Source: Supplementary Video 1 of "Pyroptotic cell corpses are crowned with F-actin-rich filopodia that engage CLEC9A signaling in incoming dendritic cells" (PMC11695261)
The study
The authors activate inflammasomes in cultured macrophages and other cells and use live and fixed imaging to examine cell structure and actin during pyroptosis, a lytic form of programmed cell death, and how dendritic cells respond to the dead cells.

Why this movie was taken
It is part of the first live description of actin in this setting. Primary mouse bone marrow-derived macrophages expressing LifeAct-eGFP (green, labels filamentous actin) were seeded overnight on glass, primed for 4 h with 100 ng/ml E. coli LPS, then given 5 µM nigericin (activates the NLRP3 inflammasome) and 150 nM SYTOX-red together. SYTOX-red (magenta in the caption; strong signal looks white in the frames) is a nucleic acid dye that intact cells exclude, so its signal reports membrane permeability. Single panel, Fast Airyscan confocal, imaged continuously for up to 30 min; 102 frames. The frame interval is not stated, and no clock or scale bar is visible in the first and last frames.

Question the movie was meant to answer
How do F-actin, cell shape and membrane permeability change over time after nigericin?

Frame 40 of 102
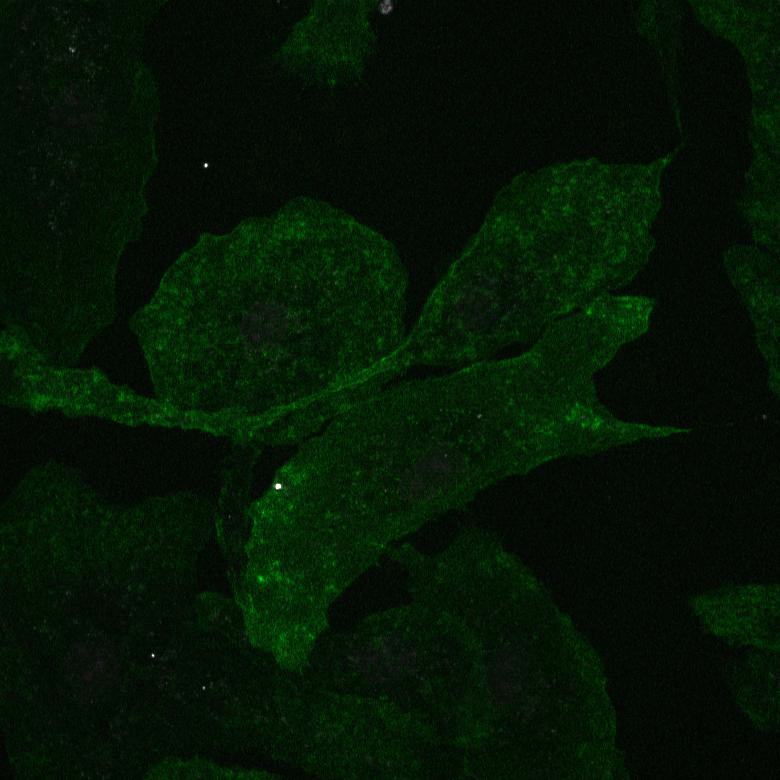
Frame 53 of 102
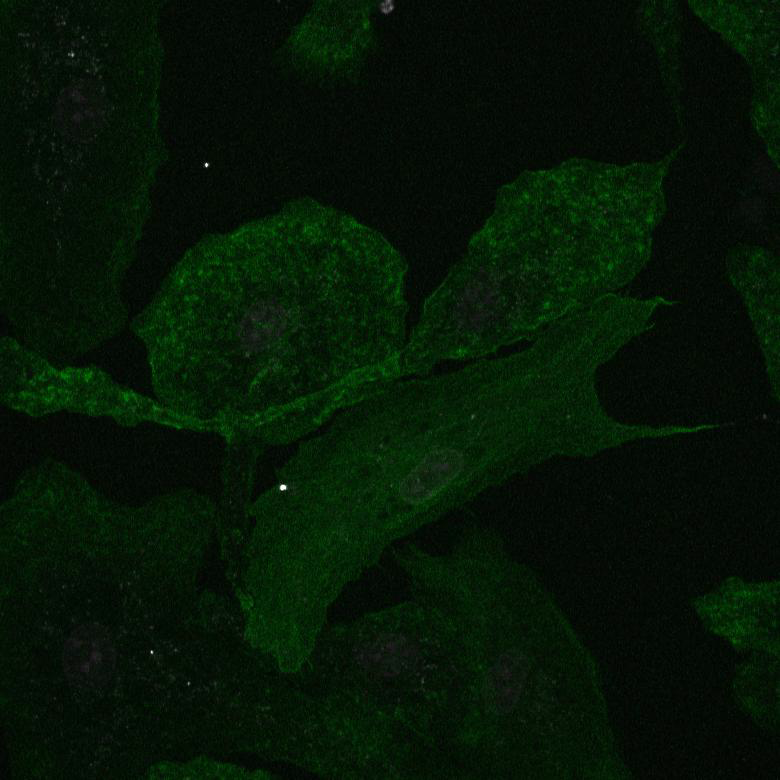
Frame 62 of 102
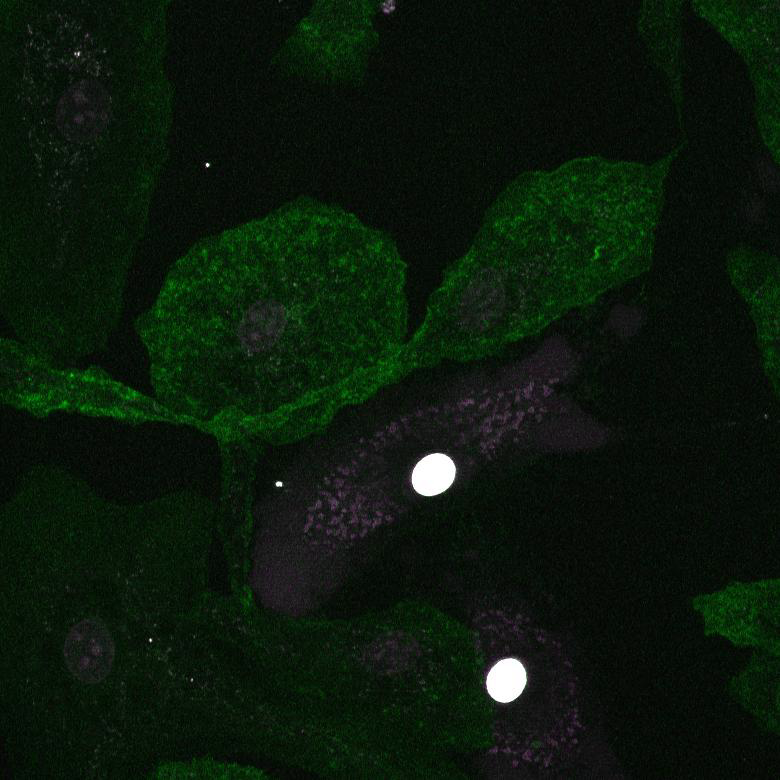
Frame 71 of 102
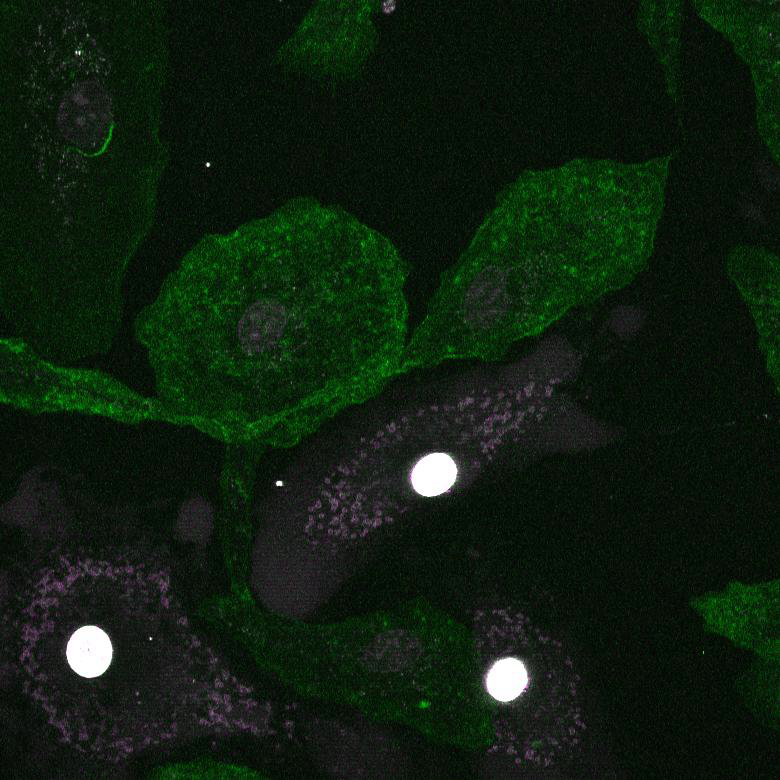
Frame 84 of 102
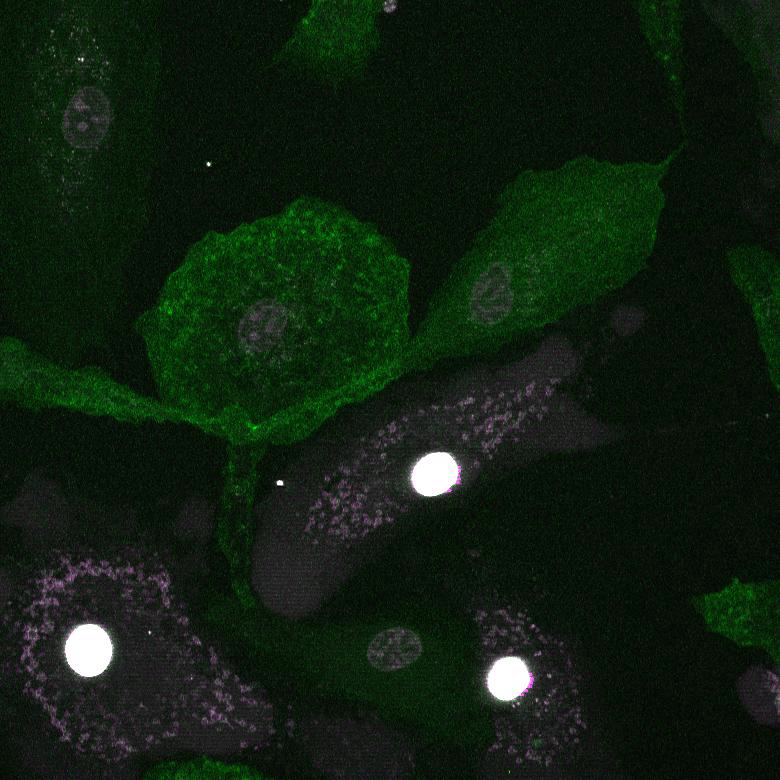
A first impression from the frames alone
Filopodium-like fibres grow out at the moment of lysis and stay visible as the cell body fades. Frames: after its F-actin clusters are gone, the elongated cell puts straight fibres over glass that was bare, along a flank that barely moves. At frame 58 they still stand out while body LifeAct is draining and the nucleus is partly stained. The upper-right cell bristles at frame 90, and the edges of the upper-edge and right-edge cells also look spiky between about frames 90 and 96. Inference: a cell with a failing membrane can still assemble or bundle filaments at its edge, and these bundles hold LifeAct longer than the soluble pool, so a corpse might keep actin-rich projections. Retraction fibres remain an alternative wherever the edge withdraws.

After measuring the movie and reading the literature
Some dying macrophages sprout actin spikes before bursting
In this movie 5 of 10 dying macrophages clearly put out thin actin spikes as they start to leak, and in the one cell measured closely this came before its contents drained away; this is the source paper's own headline result, printed from this same cell.

What could not be shown comes first. This movie has no drug, mutant or fixed stain, so filopodial identity, gasdermin D and calcium are untested here. Spikes are not seen in every dying cell: a clear burst occurs in 5 of 10 margins, with 2 doubtful and 3 without. Among the seven cells with a SYTOX-positive nucleus in view, three are clear. Cells without spikes are dim or crowded, so their absence is weak evidence.

The first reader's central cell is right. A macrophage given nigericin begins to leak and later bursts. Along this cell's lower flank, ring contrast outside the old outline stays near 1.06 (maximum 1.31) and then jumps to 3.44 at frame 57. Fibre tips cross the old outline while the margin creeps outward by about 10 px. Retraction fibres need the opposite edge motion, so they fail for this flank. They remain likely at withdrawing tips and are not excluded in the upper-right and round cells, whose measured area falls.

In the central cell the order is clear. Spikes grow at frames 56-57, when nuclear SYTOX has only begun to rise and body LifeAct is 94-103% of its plateau; the body drains over frames 58-62. The upper-right cell agrees less well, having lost about a quarter of its LifeAct by spike onset. So growth before draining is shown in one cell only. Panel times suggest roughly 24 s per frame (inference from matching panels to frames).

The idea that spikes hold LifeAct longer than the soluble pool is weak. The two signals fall nearly together, and spike LifeAct is almost gone by frame 64. Lasting actin in corpse spikes is shown by SiR-actin in Video 3 and by phalloidin in the paper.

Outgrowth repeats in one inspected cell each of Videos 2 and 3, though the Video 2 cell was spiky earlier too. Video 6 shows only the end state. The Gsdmd-/- Video 7 has spiky edges without lysis in sampled frames, so the genetic requirement rests on the paper's counts.

Nothing biological is left as new. PMC11695261 states this result in its title, cites this video for it, and prints this flank of this cell in Extended Data Fig. 1a. Most proposed tests are there: Myosin-X, phalloidin on corpses, gasdermin D, NINJ1, calcium chelation, suspended cells. I did not find formin or Arp2/3 inhibition in the passages read. Interest is low.

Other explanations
Retraction fibres: about 5% for the central lower flank (margin moved out, tips beyond it); likely for the withdrawing tips of the central and upper-right cells; not excluded for the upper-right and round cells. Paper evidence against it as a general account: suspended macrophages show projections (text a check, ED Fig. 2). Old fibres revealed by fading or scaling, about 2%: bare glass stayed 10-12 through f60 while fibre signal rose. SYTOX bleed or debris, about 1%: fibres fade while SYTOX keeps rising. LifeAct-induced bundling, about 2%: spikes also occur in the PLCd-PH cell of SV3, without LifeAct.

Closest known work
PMC11695261, the source (opened): same cell, same movie, same claim, with identity and mechanism added. Left as new: nothing biological; only that LifeAct itself leaves the fibres of one cell within about 5-7 frames of their peak. PMC10611922 (opened, two passages returned): organelles stay in pyroptotic corpses; nothing on filopodia in what was read. PMC8293990 (abstract only): cytoskeleton depolymerisation in pyroptotic astrocytes; no filopodia in the abstract.

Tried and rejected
First margin unwrapping failed from f60 and took in a neighbouring tip; redone on a shorter flank (26). First nuclear boxes missed nuclei (5); redone by segmentation (26). Peak counting did not separate frames (2-4 before, 6 at f57) and is not used. The upper-right mask in a check merged with neighbours; repeated in a box (37). In a check the lower-left box was mostly cell interior, the right-edge box was too low and the upper-left ring held the round cell's spikes; those three were judged by eye instead (39-41). Four searches found only the source paper as a direct match (23-25, 32).

